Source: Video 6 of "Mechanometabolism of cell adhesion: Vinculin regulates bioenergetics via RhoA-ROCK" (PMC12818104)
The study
The authors ask how adhesion of cells to the extracellular matrix relates to their energy use, shape and migration, focusing on vinculin, a focal adhesion protein that links actin to integrin-based adhesions. They compare parental MDA-MB-231 human breast cancer cells with vinculin-knockout cells made from them.

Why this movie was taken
It is the parental (vinculin-expressing) cell, filmed as the comparison for a knockout cell in a companion movie. The cell expresses LifeAct (red), which labels F-actin, and is stained with 20 nM MemGlow (green), a membrane dye; overlap looks yellow to orange. Single merged panel, confocal microscope (Zeiss LSM800), one frame every 5 s, clock printed from 0 to 30 sec (7 frames). Scale bar 10 µm. No drug treatment is mentioned for this movie. The small ring-shaped object at lower left is not identified by the paper.

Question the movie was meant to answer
What do the edge and protrusions of a parental cell look like over half a minute, and how are the membrane and actin signals placed relative to each other there?

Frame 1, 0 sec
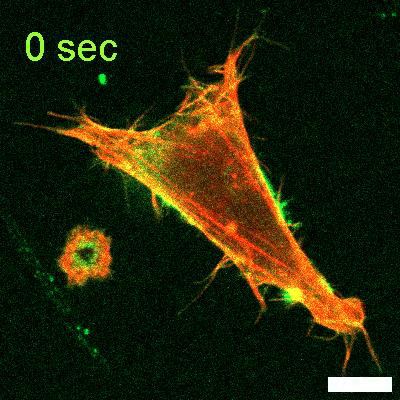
This parental breast cancer cell is spread and drawn out in the way expected when actomyosin tension pulls against grip on the matrix, though nothing here reports force directly. In adherent cells generally, integrins bind the matrix while talin and vinculin couple them to F-actin (PMC4686655), so that contractile bundles pull on anchored points and actin polymerisation pushes membrane outward between them. Here LifeAct reports F-actin and MemGlow the plasma membrane; vinculin itself is unlabelled, so adhesion sites can only be inferred. Over 30 s the movie tests how closely actin backs the membrane at the edge, as a baseline for the vinculin knockout.

The body stretches between three corners, with an inward-curving edge between the two broader-end corners and long actin bundles, probably stress fibres, running along its sides. Such arcs usually span strong adhesions, so the corners are probably anchored. Thin processes containing both actin and membrane extend from the corners and flanks; they could be filopodia or retraction fibres, which one frame cannot separate. Most of the edge carries both signals, but short stretches on both long flanks show membrane about half to one micrometre outside the actin-rich border, perhaps small ruffles, folds or actin-poor protrusions. Neither a broad, flat lamellipodium nor rounded blebs are evident on this cell, and the direction of migration cannot be told yet.

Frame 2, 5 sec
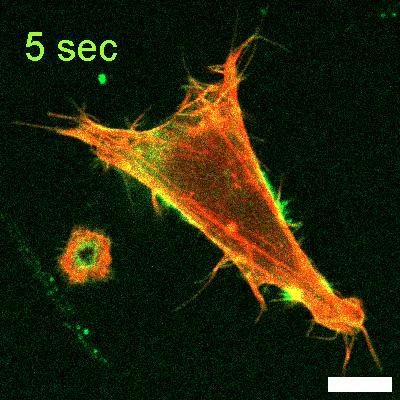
The cell body keeps its shape over these 5 s, as expected if pull and grip are balanced: the three corners, the inward-curving edge between two of them and the long actin bundles all hold their positions, with no clear net advance or retraction. That fits anchored corners, but 5 s is short, since edges of migrating cells generally move only a fraction of a micrometre in that time.

Two thin processes on the long flank are clearly mobile. A faint one near the left corner swings by about 0.7 µm at its outer end, away from that corner, while the long one farther down the flank swings by about half a micrometre toward the left corner. Both turn about bases that stay close to the same place. Because neighbours swing in opposite directions while the body is still, a shift of the whole field cannot explain them; their tips are probably loosely attached or free, moved by fluid, thermal motion or actin at the base. Most corner processes barely move and may be held by the substrate.

The membrane-rich, actin-poor stretches persist on both flanks. They face outward on opposite sides, so a simple shift between channels cannot explain them, though out-of-focus folds still could.

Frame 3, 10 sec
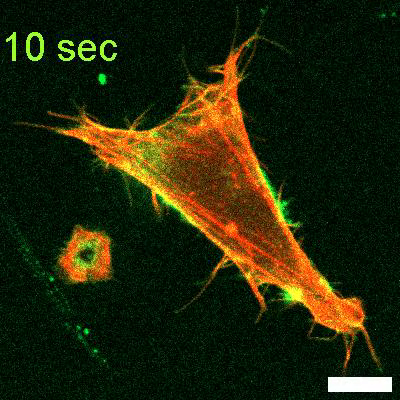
The cell body keeps the same spread, tensed-looking shape for another 5 s. Its three corners, the inward-curving edge and the side bundles stay in register, so no direction of migration emerges. Ten seconds of stability makes the anchored-corner reading a little firmer, although adhesions themselves are still unseen.

The long process on the lower flank swings back by about half a micrometre, reversing its movement of the previous interval, with its base still fixed. A reversal within 5 s fits a flexible process with a free or weakly held tip better than steady growth. The faint flank process also moves slightly back toward the left corner, by about 0.2 µm at its outer end. The processes at the left corner and the short pair on the inward-curving edge keep nearly the same length and angle, as retraction fibres or stalled filopodia would. A thin process on the opposite flank, just above the membrane spikes, looks dimmer at its outer end in both LifeAct and MemGlow; it may have shortened or tilted out of focus.

MemGlow still extends beyond the actin border on both flanks, so these actin-poor membrane folds last at least 10 s. Its grainy signal inside the cell near the left corner also persists, perhaps from internalised dye or upper-surface membrane.

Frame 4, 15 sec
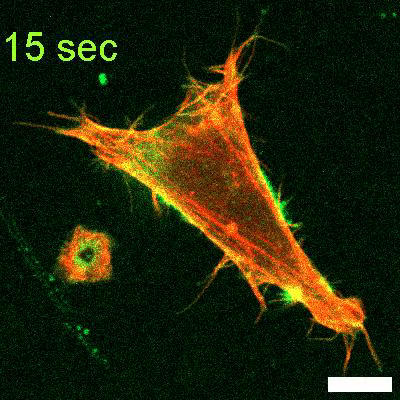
The cell body stays still through this third interval, with corners, inward-curving edge and side bundles all in place, so any reshaping is confined to the thin processes. These now move less than before: the long process on the lower flank, a fine curved one at the upper corner and the side branch at that corner's tip each shift by roughly 0.2 to 0.35 µm at the outer end, while their bases stay fixed. This supports loosely held or free tips there, so the upper corner is not as uniformly still as its steady outline suggests. Bending by fluid or by actin at the base could both produce it.

The faint flank process can be followed nearly a micrometre farther out, but its tip is so dim that a change in focus explains this as well as growth. The left-corner processes and the pair on the inward-curving edge keep their length, as retraction fibres or stalled filopodia would.

MemGlow still lies outside the actin border on both flanks without clear advance, so these membrane folds are probably not rapidly extending protrusions.

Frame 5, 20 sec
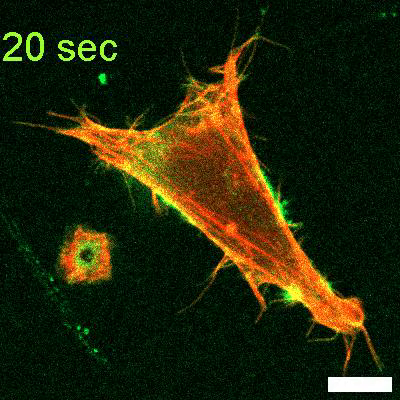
The cell body holds its place for a fourth interval: the three corners, the inward-curving edge and the long side bundles stay put, so 20 s have brought no clear advance or retraction.

The faint flank process near the left corner again behaves as if its outer end is free. Its tip swings by roughly 0.4 µm away from that corner and the shaft looks straighter, while the base stays put. Its longer visible reach from 15 s is kept, so the extra length is not a one-frame flicker, although slight growth and a tip settling into the focal plane still look alike. The fine curved process at the upper corner springs back by about 0.4 µm, again as a flexible process would. The left-corner processes and the long lower-flank one hold nearly still.

At the narrow corner, two thin processes that lie tip to tip are drifting apart, one sagging slightly farther from the body so that a small gap opens between their ends. Their tips therefore touch or cross rather than form one fixed loop.

MemGlow still lies outside the actin border on both flanks. On the flank below the upper corner it forms short spiky projections rather than a smooth sheet, suggesting small folds or fine protrusions with little detectable F-actin.

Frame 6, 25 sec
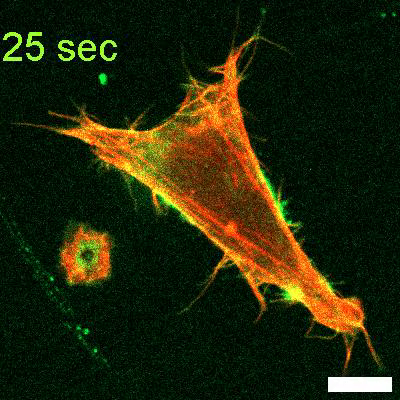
The cell body remains unmoved, with corners, inward-curving edge and side bundles in place, so 25 s have produced no clear net migration.

The sharpest movement is at the narrow corner, where the sagging one of the two tip-to-tip processes jumps back toward the body by about half a micrometre and its end meets its neighbour again. A return this quick after slow drift fits an elastic or fluid-moved process better than actin-driven growth. The faint flank process near the left corner also swings on in the same direction, by about a third of a micrometre at its outer end, and its shaft bends again after looking straighter at 20 s. The side branch at the tip of the upper corner shifts by a similar amount. Repeated bending without clear lengthening supports free or weakly held tips, moved by fluid, thermal fluctuation or actin activity at the base. The left-corner processes and the pair on the inward-curving edge keep their reach, so attached tips or stalled filopodia remain plausible there.

MemGlow persists outside the actin border on both flanks, including the short spikes, without a measurable advance. These membrane-rich features therefore look like lasting surface folds or fine projections, not a spreading lamellipodium.

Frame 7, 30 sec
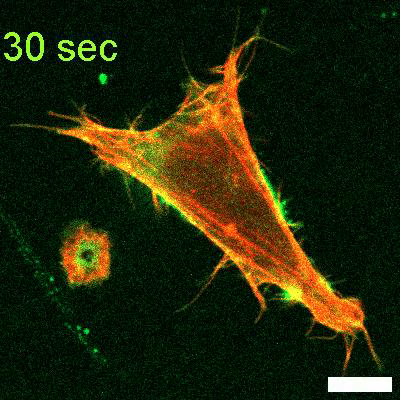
The cell ends the half-minute with its body where it began: the three corners, the inward-curving edge and the side bundles hold, so neither spreading nor migration is resolved in 30 s. This is what balanced contraction and grip would produce, although neither is measured here.

Movement stays in the thin processes. The faint flank process swings back by about 0.4 µm toward the left corner, and the long lower-flank process bends the same way by about a quarter of a micrometre. The longest left-corner process now bows, its outer end shifting by nearly half a micrometre, so its tip is probably less firmly held than its earlier stillness suggested. It can also be followed 0.3 to 0.5 µm farther out, but its outer half brightens at the same time, so a better-focused tip is as likely as a short burst of growth. Flexing by fluid, thermal motion or actin activity at the base would fit the swings.

F-actin backs most of the edge and runs into the processes, while MemGlow-rich, actin-poor folds or fine spikes persist on both flanks without clear advance. No rounded bleb has swollen from the edge. This stability is compatible with vinculin-supported anchorage, but only the knockout comparison can test that.

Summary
The parental cell holds a spread, three-cornered shape, probably by balancing actomyosin tension against grip on the matrix. In adherent cells generally, vinculin reinforces the link between F-actin and integrin adhesions (PMC4686655); here neither adhesions nor forces were measured, so anchored corners are an inference. From 0 to 30 s the three corners, the inward-curving edge and the long LifeAct-rich side bundles kept their places, with no resolved spreading, retraction, migration or blebbing.

Movement was confined mainly to thin processes. The faint process near the left corner swung by roughly 1 µm between 0 and 25 s, most of it in the first 5 s, then partly back by 30 s. The long lower-flank process swung half a micrometre one way by 5 s and back by 10 s. At the narrow corner, one of two tip-to-tip processes sagged slowly until 20 s and jumped back by half a micrometre at 25 s. The longest left-corner process bowed at 30 s. Bases stayed nearly put. Small gains in visible length, in the faint process from 15 s and the left-corner one at 30 s, could be growth or focus; a process on the opposite flank faded at its outer end. Reversing swings fit flexible retraction fibres or stalled filopodia with weakly held tips better than sustained growth. Membrane-rich, actin-poor folds or spikes persisted on both flanks throughout.

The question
Mostly answered for this cell. All frames show a largely stationary edge: smooth and actin-bundled, bearing thin processes, without a broad lamellipodium or blebs. F-actin and membrane overlap along most of this edge and in many processes. The exceptions are short stretches on both flanks where MemGlow extends roughly 0.5 to 1 µm beyond the LifeAct border, from 0 to 30 s. The companion knockout cell looks very different: rounded, with large blebs outlined by LifeAct and MemGlow. About 13 to 22% of its outlined area changes between frames, against about 2% here. One merged confocal plane cannot give the exact gap between membrane and actin, and weak LifeAct does not prove actin is absent. One cell of each kind over 30 s cannot reveal slow edge movement or show that vinculin alone causes the difference.

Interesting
1. The separate ring-shaped object, about 9 µm across, reshapes throughout while the main cell stays still. A notch between two lobes fills by about 15 s, the lobe facing the dotted line then draws in, and a dim MemGlow-rich bulge appears beside it from about 20 s. Its signal-poor centre shrinks from about 2.5 to 0.9 µm². LifeAct surrounds a MemGlow ring, so it could be a small rounded cell or fragment making bleb-like lobes, or part of a cell entering the focal plane. The shape change is clear; its identity is not. A z-stack with a DNA stain and longer filming would help.

2. A dotted MemGlow line without visible LifeAct lies away from the cell. It may be the edge of a neighbour lacking LifeAct, or membrane left on the matrix by a migrating cell. It is clearly present, but its origin is a guess. Brightfield, phalloidin staining and tracking before this movie would separate these.

3. The membrane-rich spikes sit beside tensed-looking flanks rather than at corner tips. They could be stored membrane folds or protrusions with sparse actin. Their persistence is clear, but a membrane reserve is speculative. Separate-channel z-stacks, phalloidin and hypotonic stretching could test whether they contain actin and unfold.

